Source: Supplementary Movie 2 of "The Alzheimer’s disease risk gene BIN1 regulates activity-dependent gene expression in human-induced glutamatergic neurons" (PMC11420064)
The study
The authors compare isogenic human iPSC-derived neural cells that are BIN1 wild type, heterozygous or knockout, in cerebral organoids and in neuronal cultures made by inducing ASCL1 in neural progenitors (ASCL1-hiNs). They study gene expression, electrical activity, calcium and synapses. Human cortical astrocytes are added to the ASCL1-hiN cultures to support maturation.

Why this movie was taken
It is one of a wild-type and knockout pair of live recordings. Neurons were transduced with the fluorescent glutamate sensor iGluSnFR after 2 weeks of differentiation and imaged 2 weeks later. The single grey channel is the sensor, which brightens when it binds glutamate outside the cell. Going by the order in the caption this is the BIN1 knockout; no label in the frames confirms it. The caption gives 1000 frames played at 100 frames per second; this file has 500. Real frame interval and scale are not given.

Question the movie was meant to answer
Where and how often do glutamate signals occur on these neurons, and does this depend on BIN1?

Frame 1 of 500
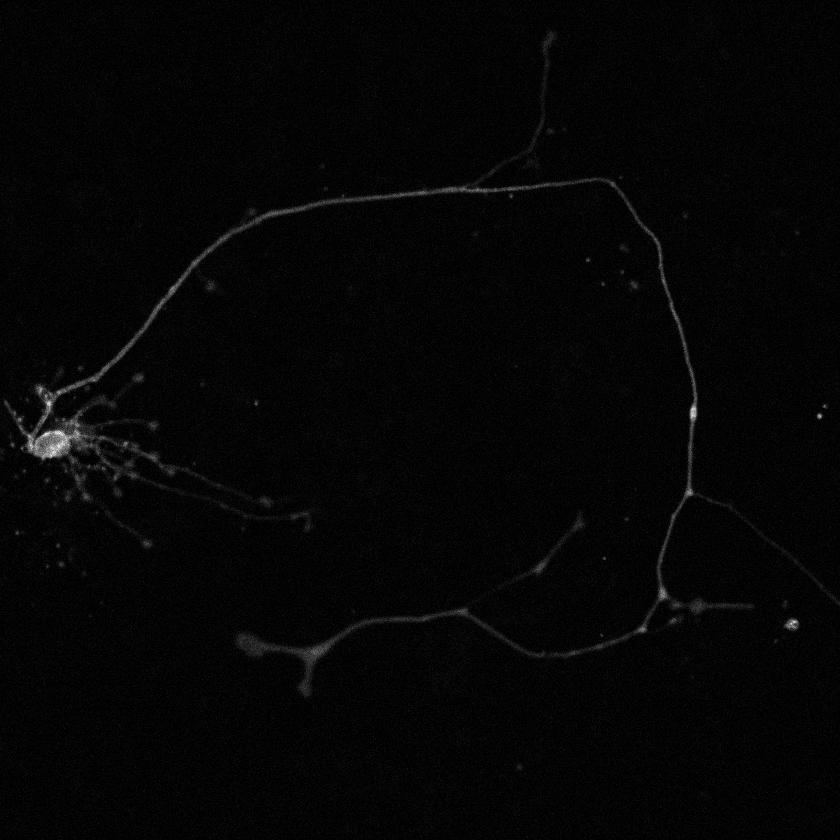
The system is a human induced neuron wearing a glutamate sensor on its surface, so it reports transmitter reaching its membrane, whether from unlabelled neighbours or from its own terminals. Its oval soma sends out a tuft of short, thin, knob-tipped processes, probably immature dendrites, and one much longer branching neurite of fairly even calibre, probably the axon. Some of that neurite's distal branches end in swellings that resemble growth cones, fitting a cell about four weeks into differentiation.

Normally, calcium entry at a terminal triggers vesicle fusion, glutamate briefly floods nearby membrane and iGluSnFR brightens; diffusion and uptake, largely by astrocytes, then clear it. The astrocytes added to these cultures are not visible here. BIN1 binds and bends membranes, and other work links it to endocytosis, vesicle release and calcium channel regulation, so its loss could alter where or how often glutamate appears. This cell is presumed to be the knockout.

For now the frame gives only a starting level. The soma is brightest, with a strong rim, and the neurites are dimmer, but this probably reflects the amount of sensor and membrane, including some internal sensor, more than glutamate. The bright spot along the distal neurite could be a varicosity or a release event; only a rise and fall over time would tell.

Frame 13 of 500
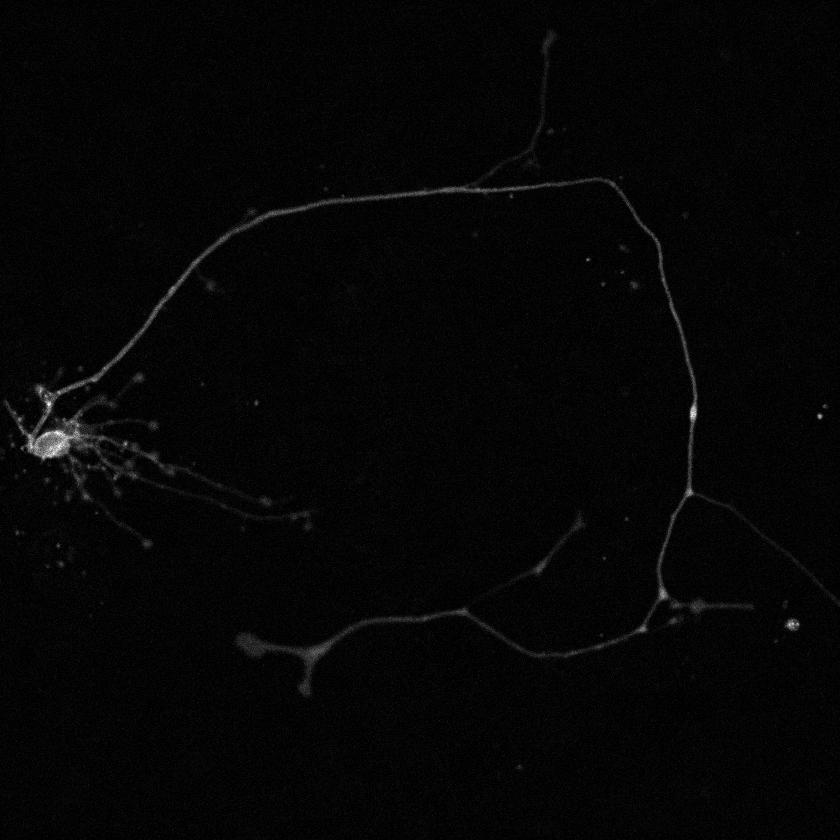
The neuron appears to be at rest with respect to glutamate: over these first frames no stretch of soma, dendrite or axon brightens and fades beyond frame-to-frame flicker. The grainy shifts within the soma are noise on a strong, steady signal, so they say nothing about transmitter.

The bright spot on the distal axon holds its brightness and position throughout. Synaptic glutamate is normally cleared within milliseconds, and iGluSnFR signals usually decay within tens to hundreds of milliseconds, so this steadiness favours a varicosity or local accumulation of sensor over a single release event, though with the frame interval unknown a sustained signal is not excluded. The growth-cone-like endings and knob-tipped dendrites also keep their shape, as expected if the interval is too short for visible outgrowth.

This quiet stretch sets the baseline. It cannot be credited to BIN1 loss, because sparse spontaneous release in young neurons would leave similar gaps, and very brief or weak events could go undetected.

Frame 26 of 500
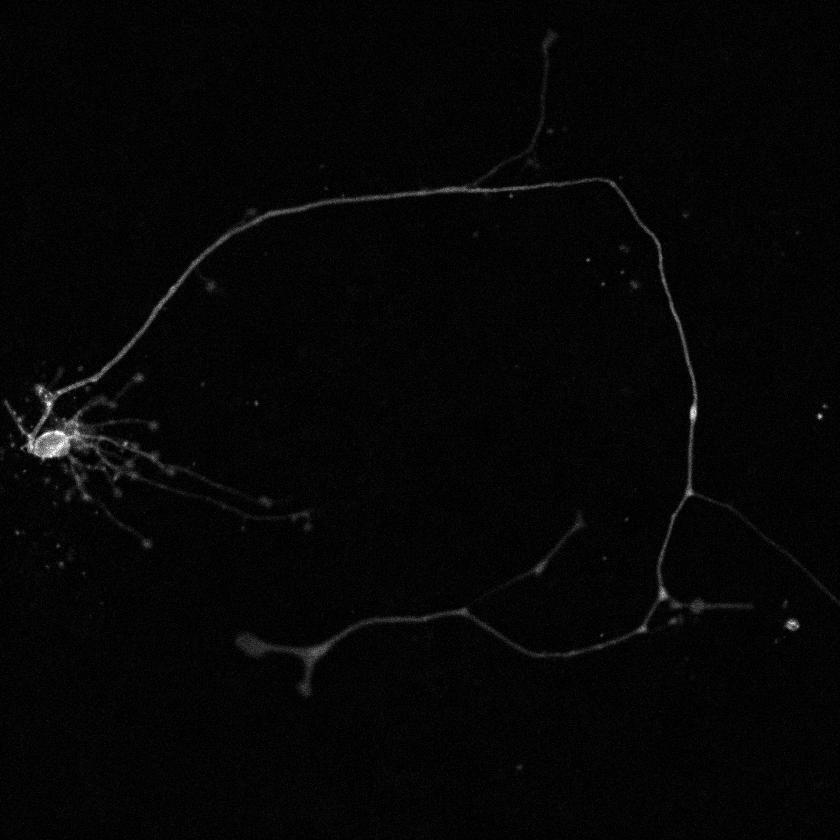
The neuron is now being reached by glutamate: its sensor starts to brighten around frame 21 and by this frame is close to the top of a rise, almost simultaneously along the whole cell. The gain is uneven. It is largest at the soma and axon base and along the stretch of axon leading up to the distal bright spot, roughly 15-20% above the earlier level, and only about half that or less along the axon between them, in the dendrites and at the growth-cone-like endings. A few percent of this is a start-up brightening that non-neuronal debris shares, but debris makes no such jump.

A single terminal should light a small patch, so a rise at two separated places within about a frame points to many terminals firing together. The likely source is a burst in the unlabelled network around this cell; its own terminals may contribute. The bright spot itself brightens only weakly, so it remains more likely a varicosity or sensor accumulation than the source.

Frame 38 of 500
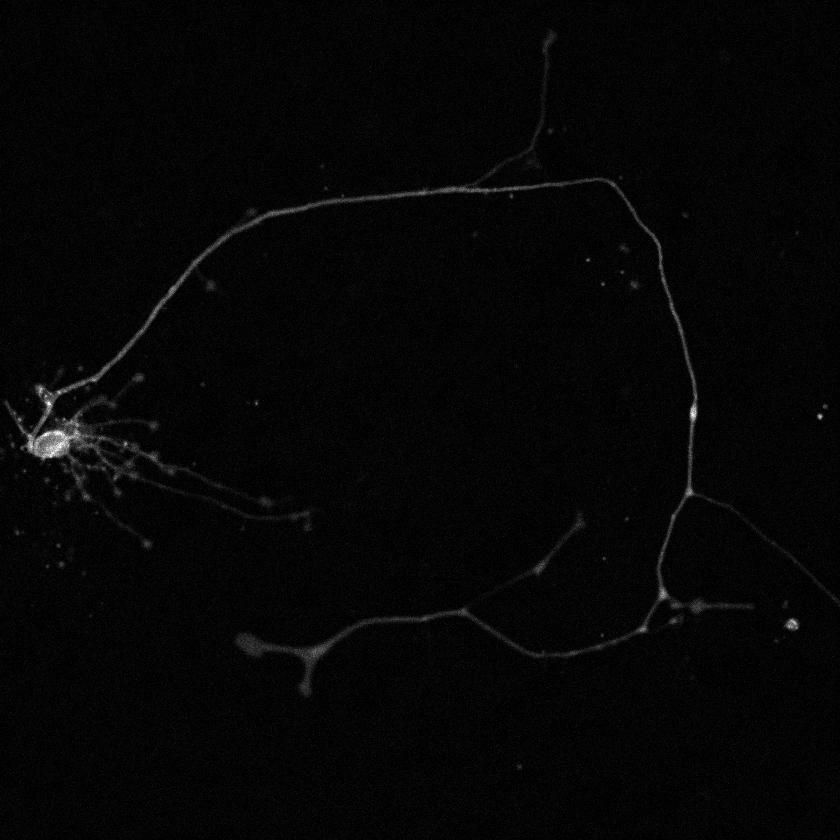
The glutamate wave peaks near frame 28 and is now being cleared, so the rise at the soma was a real event. At its peak the soma and axon base stood about 15-20% above rest and the hot stretch of distal axon slightly more. The wave stays above half its height for about 14 frames, with a quick rise and slower fall, as expected when release stops and diffusion and uptake take over.

Clearance is not uniform. The distal axon stretch is already almost back to rest, while the soma still keeps roughly a quarter of its gain. Glutamate may linger longer among the crowded processes around the soma, or release there may last longer.

The swollen side process at the axon's first bend brightens with the soma and then fades. Its tip, middle and base puncta stay put, so the apparent outline around a darker centre is single-frame noise rather than membrane rearrangement. One wave cannot be tied to BIN1 loss.

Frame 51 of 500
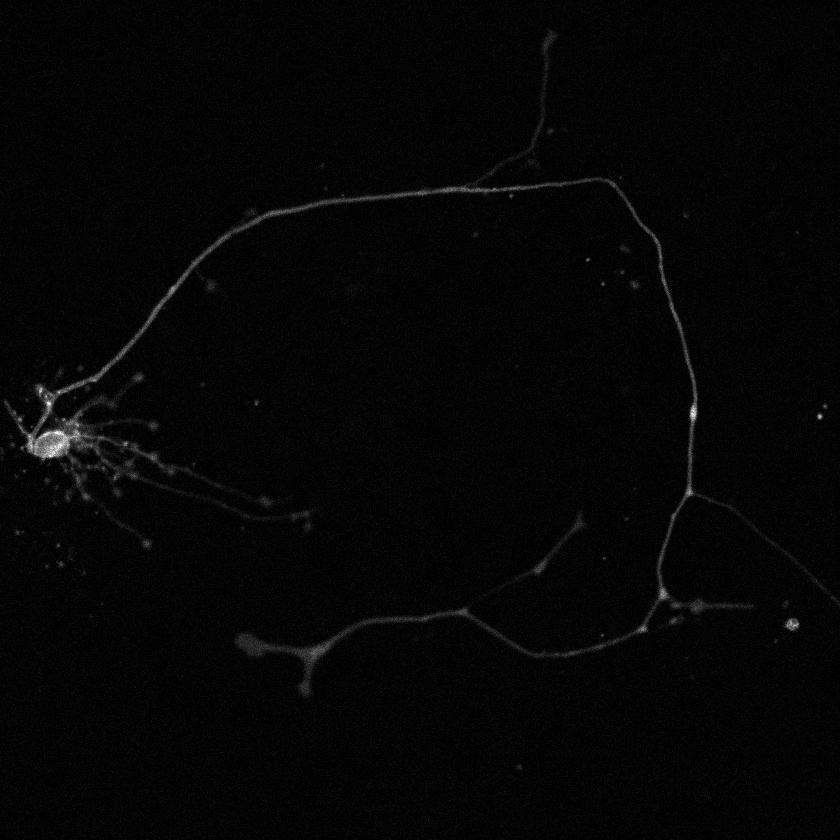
The neuron returns to rest as the last of the glutamate is cleared: the soma and axon base, which still held part of their gain, fall back to a level by about frame 45 and stay there, while the distal axon stretch had already recovered. This complete return shows that the sensor was reporting a passing signal, not a lasting change in its amount. No stretch of membrane flashes on its own; a local rise of about 20% would probably have been noticed, but weaker release could be missed.

The swollen side process at the first bend of the axon keeps its tip, middle and base puncta in place, so the changing outline seen in single frames reflects noise, not jostling endosomes. These puncta are probably stable accumulations of sensor-bearing membrane.

One wave in about fifty frames shows that glutamate does reach this cell. With the frame interval unknown it gives no rate in time and no comparison with wild type.

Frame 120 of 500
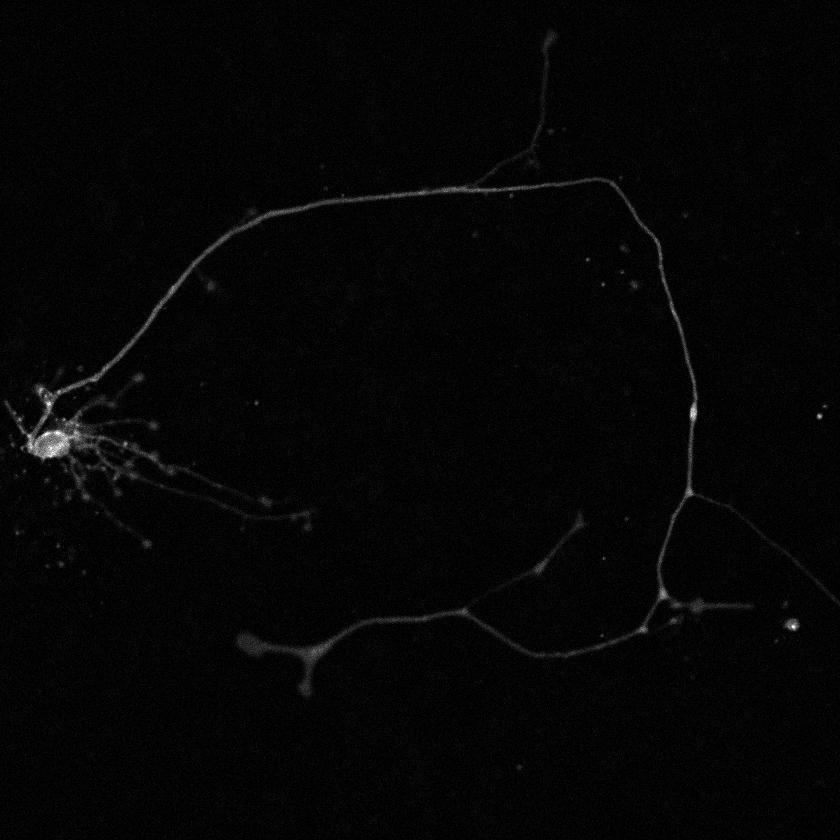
The neuron receives a second glutamate wave during this stretch: the sensor starts to rise around frame 74, peaks near frame 83 and is back to rest well before this frame. It follows the first peak by about 55 frames and repeats its pattern, with the soma, axon base and distal axon stretch each gaining about 14-15% and the intervening axon and the growth-cone-like endings only 5-7%.

That the same two regions respond most again suggests fixed places where active terminals crowd against this cell, or where it releases itself, instead of glutamate spreading evenly through the medium. The two regions rise together to within about a frame, as a burst shared by many cells would make them. Stationary debris beyond the axon does not follow the wave, which argues against lamp or focus changes.

The side process keeps its puncta, and the distal spot stays put while brightening only slightly. A repeating wave in a single presumed knockout cell still does not separate BIN1 effects from normal network behaviour.

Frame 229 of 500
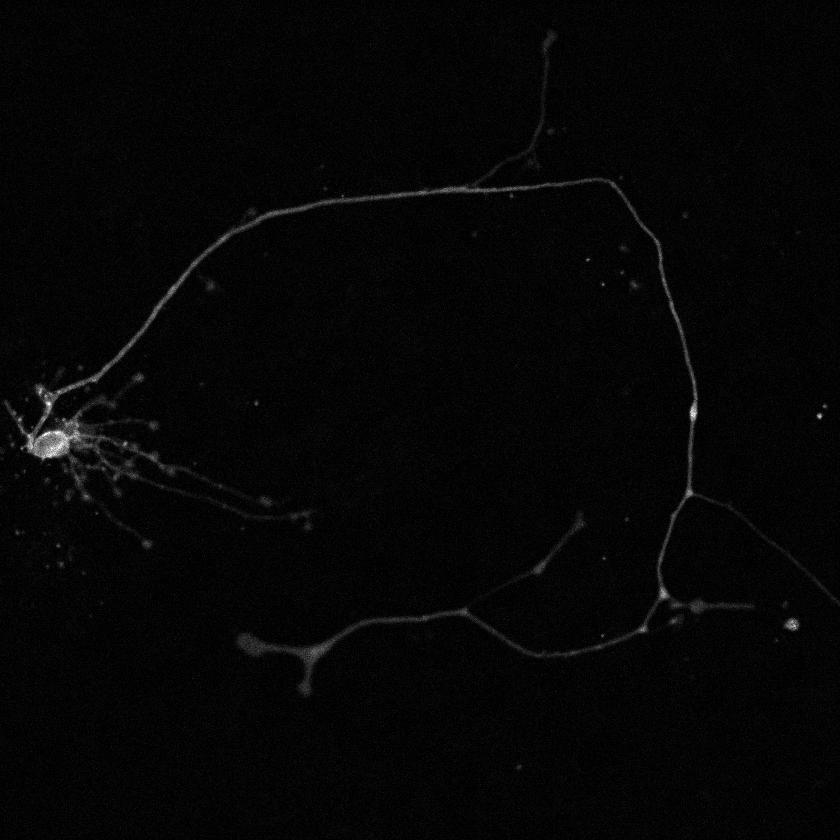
The neuron is bathed in two more glutamate waves here, peaking near frames 135 and 188, and is at rest again at this frame. With peaks 50-55 frames apart and each lasting about 12 frames above half height, the activity now looks like a rhythm. Rhythmic network bursting is the likeliest cause: sister cultures from this study loaded with a calcium dye are dense, and many of their neurons light up together in recurrent waves. This cell looks isolated only because its neighbours carry no visible sensor.

Both waves again favour the soma with the axon base and the distal axon stretch, at roughly 12-17%, and the stretch just beyond the bright distal spot responds far less. The spot gains about 5-6%, so much of its sensor may sit inside the cell, out of reach of glutamate.

Axon endings and dendritic tips neither grow nor retract, and the side process keeps its puncta in place. A BIN1 effect cannot be judged from this cell alone.

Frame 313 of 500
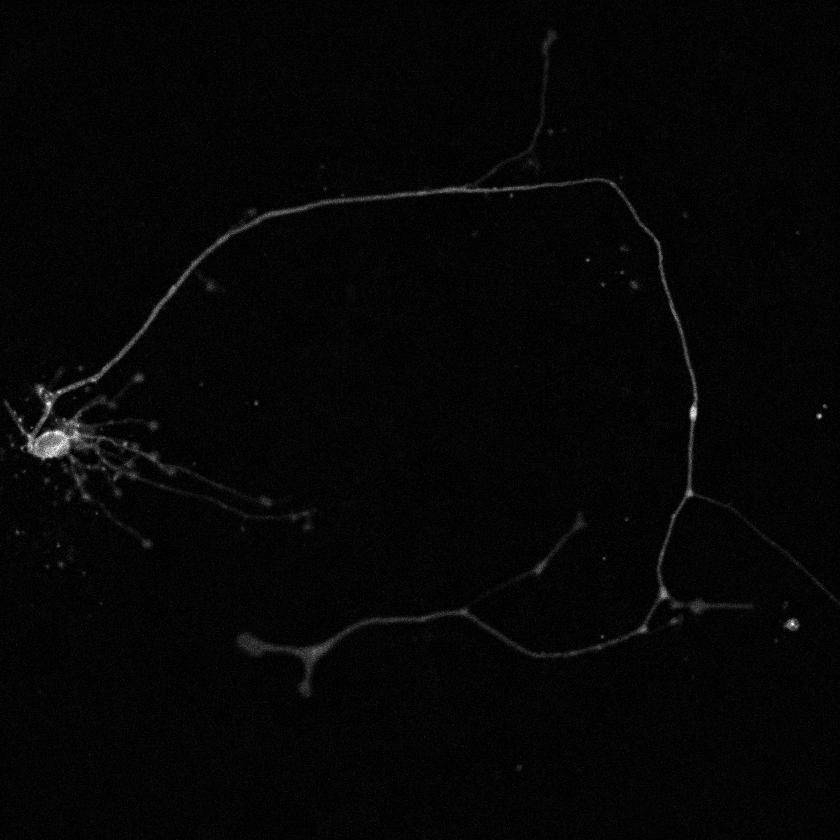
The neuron goes through two further glutamate waves, peaking near frames 238 and 284, and has cleared both by this frame. The peaks are a little closer together than before, 46-50 frames apart, so the rhythm is regular without being clock-like. That suits a network that fires, recovers and fires again, more than a fixed external trigger.

The response map is unchanged: the soma gains about 11%, the axon base and distal axon stretch 13-16%, and the growth-cone-like endings about 4%. The distal stretch also recovers fastest, while the terminal branches fade slowly and weakly. A real difference in release or clearance along the cell would produce this; one lamp or focus change acting on everything would not.

The sensor's resting level is not falling, so bleaching is not limiting what it can report. The side process holds its puncta, and its changing outline in single frames is noise. Nothing here assigns the rhythm to BIN1 loss.

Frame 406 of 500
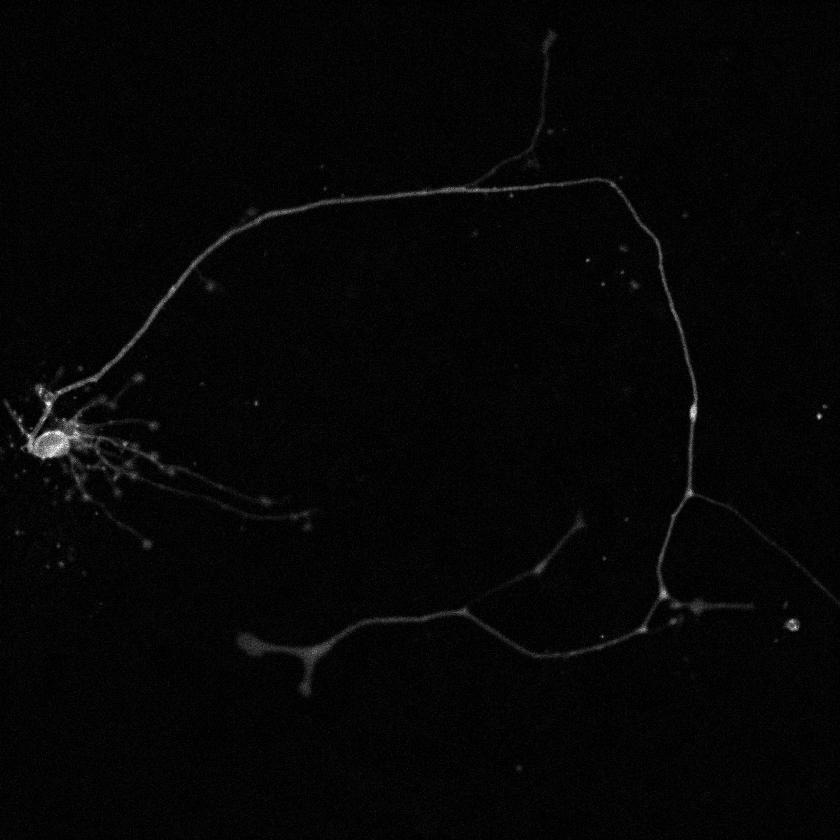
The neuron receives two more glutamate waves, peaking near frames 331 and 387, and is quiet again at this frame. The gap between them, about 56 frames, is among the longest so far, after one of only 47. This variation is natural for a network that must recover between bursts, for example by refilling vesicles or recovering from after-burst inhibition, though neither is visible here.

The soma and distal axon stretch do not scale strictly together: the soma gains 11-12% in both waves, while the distal stretch gains about 17% in the first and 14% in the second. Different sets of terminals therefore probably supply the two regions, although they fire in the same burst.

The distal spot brightens slightly with each wave and returns to its steady level. The side process keeps the same puncta, so its two-lobed look in this frame is noise and not a change of shape. Dendritic tips and axon endings neither advance nor retract. A BIN1 effect would need the wild-type comparison in many cells.

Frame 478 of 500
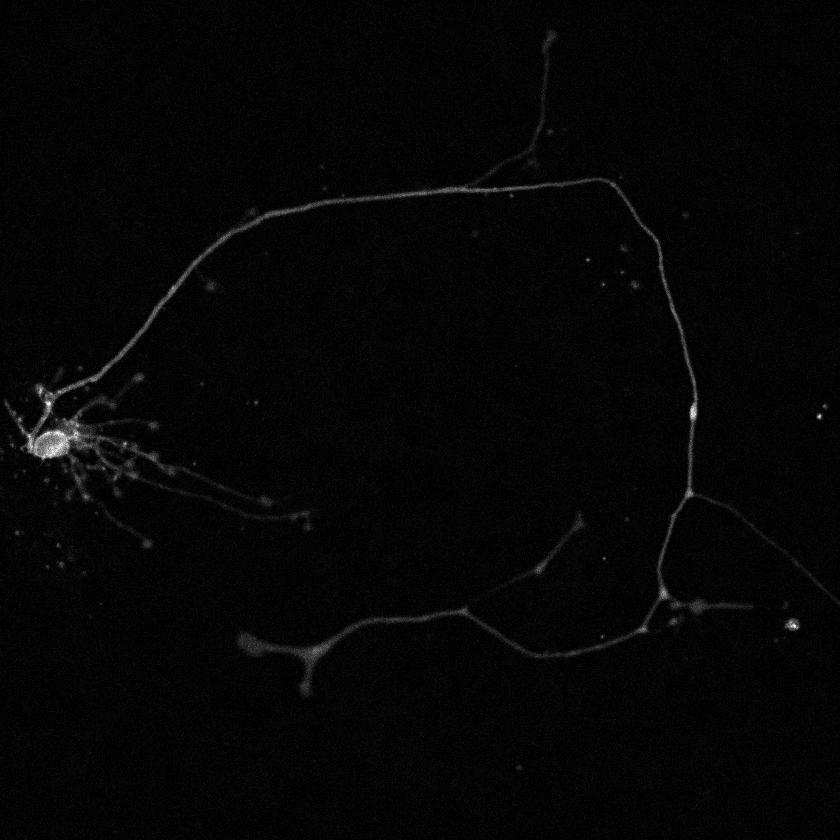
The neuron meets one more glutamate wave, peaking near frame 440, and at this frame is at rest just as the next would be due. The wave again reaches the whole cell within about a frame, with the soma gaining about 12% and the distal axon stretch about 18%. The sensor is plainly responsive, so the quiet between waves means little glutamate, within the limit that weak local release could be missed.

The resting level of the neuron has crept up to about 6% above its value after the first wave, in soma and axon alike, while bright debris has changed by about 1%. Glutamate may be building up slowly between waves, or the sensor's own brightness may be drifting; nothing here tells them apart.

The distal spot, the side process and its base punctum keep their places, and the sharper soma rim in this single frame is noise. The wave's cause and any dependence on BIN1 cannot be read from this cell alone.

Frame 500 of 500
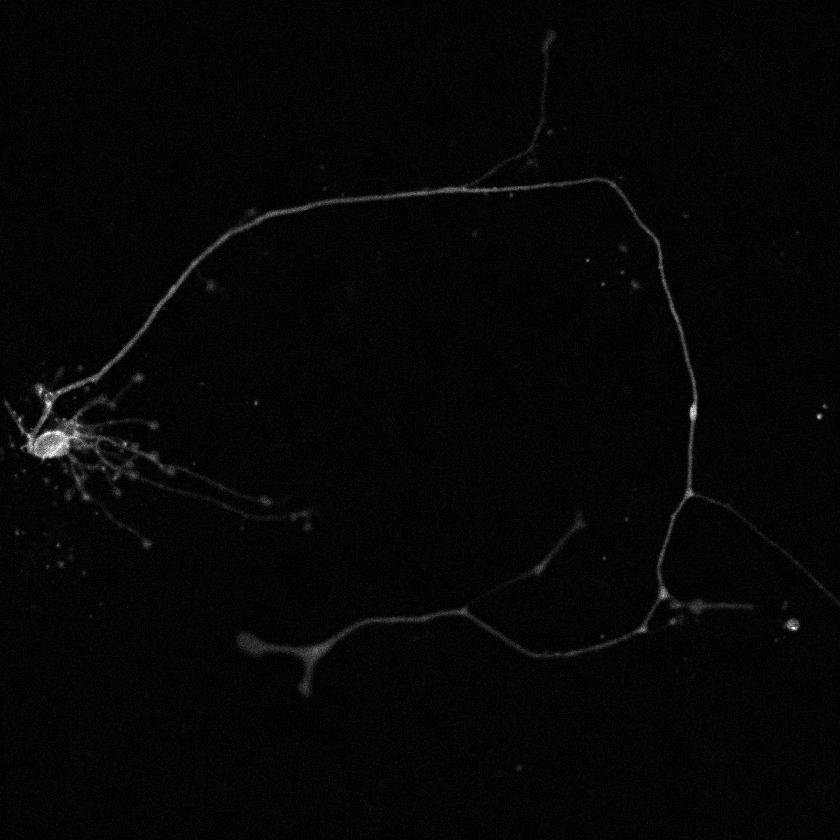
The neuron ends the recording while clearing another glutamate wave, which began near frame 482 and peaked near frame 487. At the last frame the soma still holds roughly a quarter of its gain while the distal axon stretch is nearly back to rest, the same order of recovery as after the first wave.

This makes ten waves in 500 frames, 46-56 frames apart. The soma's gain has shrunk, from about 14% in the second wave to 9% now, while the distal stretch still gains 16-17%. Input near the soma may be weakening or its sensor starting from a fuller level, whereas the distal axon's supply holds up. The distal spot, the side process and the axon and dendrite endings have kept their shape throughout.

The simplest account is a neuron in a rhythmically bursting network that repeatedly bathes it in glutamate, perhaps with release from its own terminals. One presumed knockout cell cannot show whether BIN1 loss changes this, and the file holds only half of the captioned frames.

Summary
Glutamate released by vesicle fusion normally brightens iGluSnFR on nearby membrane, then is cleared by diffusion and uptake. This young human neuron, with a soma, short dendrites and one long branched axon, is bathed in glutamate ten times, with peaks near frames 28, 83, 135, 188, 238, 284, 331, 387, 440 and 487. Each wave rises quickly, falls more slowly and lasts 11–14 frames above half height. The whole cell brightens within about a frame, by about 10% overall, but the soma with axon base and one stretch of distal axon respond most. Between waves it returns to a resting level that creeps up about 6% after the first wave, so bleaching is not limiting. Non-neuronal debris barely follows the waves, and axon width and position do not change with them, so a lamp or focus change is unlikely. The likeliest cause is recurrent network bursts: the study's calcium recordings show dense cultures in which many neurons light up together in repeated waves. The cell's own terminals may contribute. Axon endings and dendrites neither grew nor retracted.

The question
Partly answered. Where: over the whole cell, with typical gains of about 12% at the soma, 15% at the axon base and along the axon leading up to the bright distal spot, 5–8% along the rest of the axon and in the dendrites, and about 4% at the growth-cone-like endings. No convincing isolated local release was found; local rises below about 20% could be missed. How often: one wave every 46–56 frames, mean 51; without the frame interval this is not a rate in time. Dependence on BIN1: not answered. The paired movie, presumed wild type, shows eleven similar waves 36–45 frames apart, of similar gain (8–10%) and slightly shorter (8–10 frames). That is one cell each from different cultures, and the frame interval is not known to match. Elsewhere, losing BIN1 from mouse excitatory neurons lowers vesicle release (PMC12475854).

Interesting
First, the waves are rhythmic but not clock-like, and recur in both genotypes' movies. I am fairly confident they reflect network bursting. Blocking spikes with tetrodotoxin should abolish them, and a glutamate-insensitive sensor would expose any pH effect.

Second, two distant regions respond most and recover differently: the distal axon stretch falls with a time constant of about 3.6 frames, the soma 4.8. Their gains also vary separately, the soma's shrinking while the distal stretch holds. Different terminals probably supply them, or local uptake differs; in cortical cultures astrocytic glutamate transport shapes synchronous bursts (PMC8153059). My confidence is moderate. Presynaptic labelling and partial uptake block would test this.

Third, the bright distal spot, just beyond the responsive stretch, gains only about 5%, so much of its sensor may be internal. The side process at the axon's first bend likewise keeps fixed puncta, perhaps endosomes; this is a guess. BIN1 knockout narrows early endosomes in human induced neurons (PMC8742943), so endosomal labelling across genotypes would be informative.

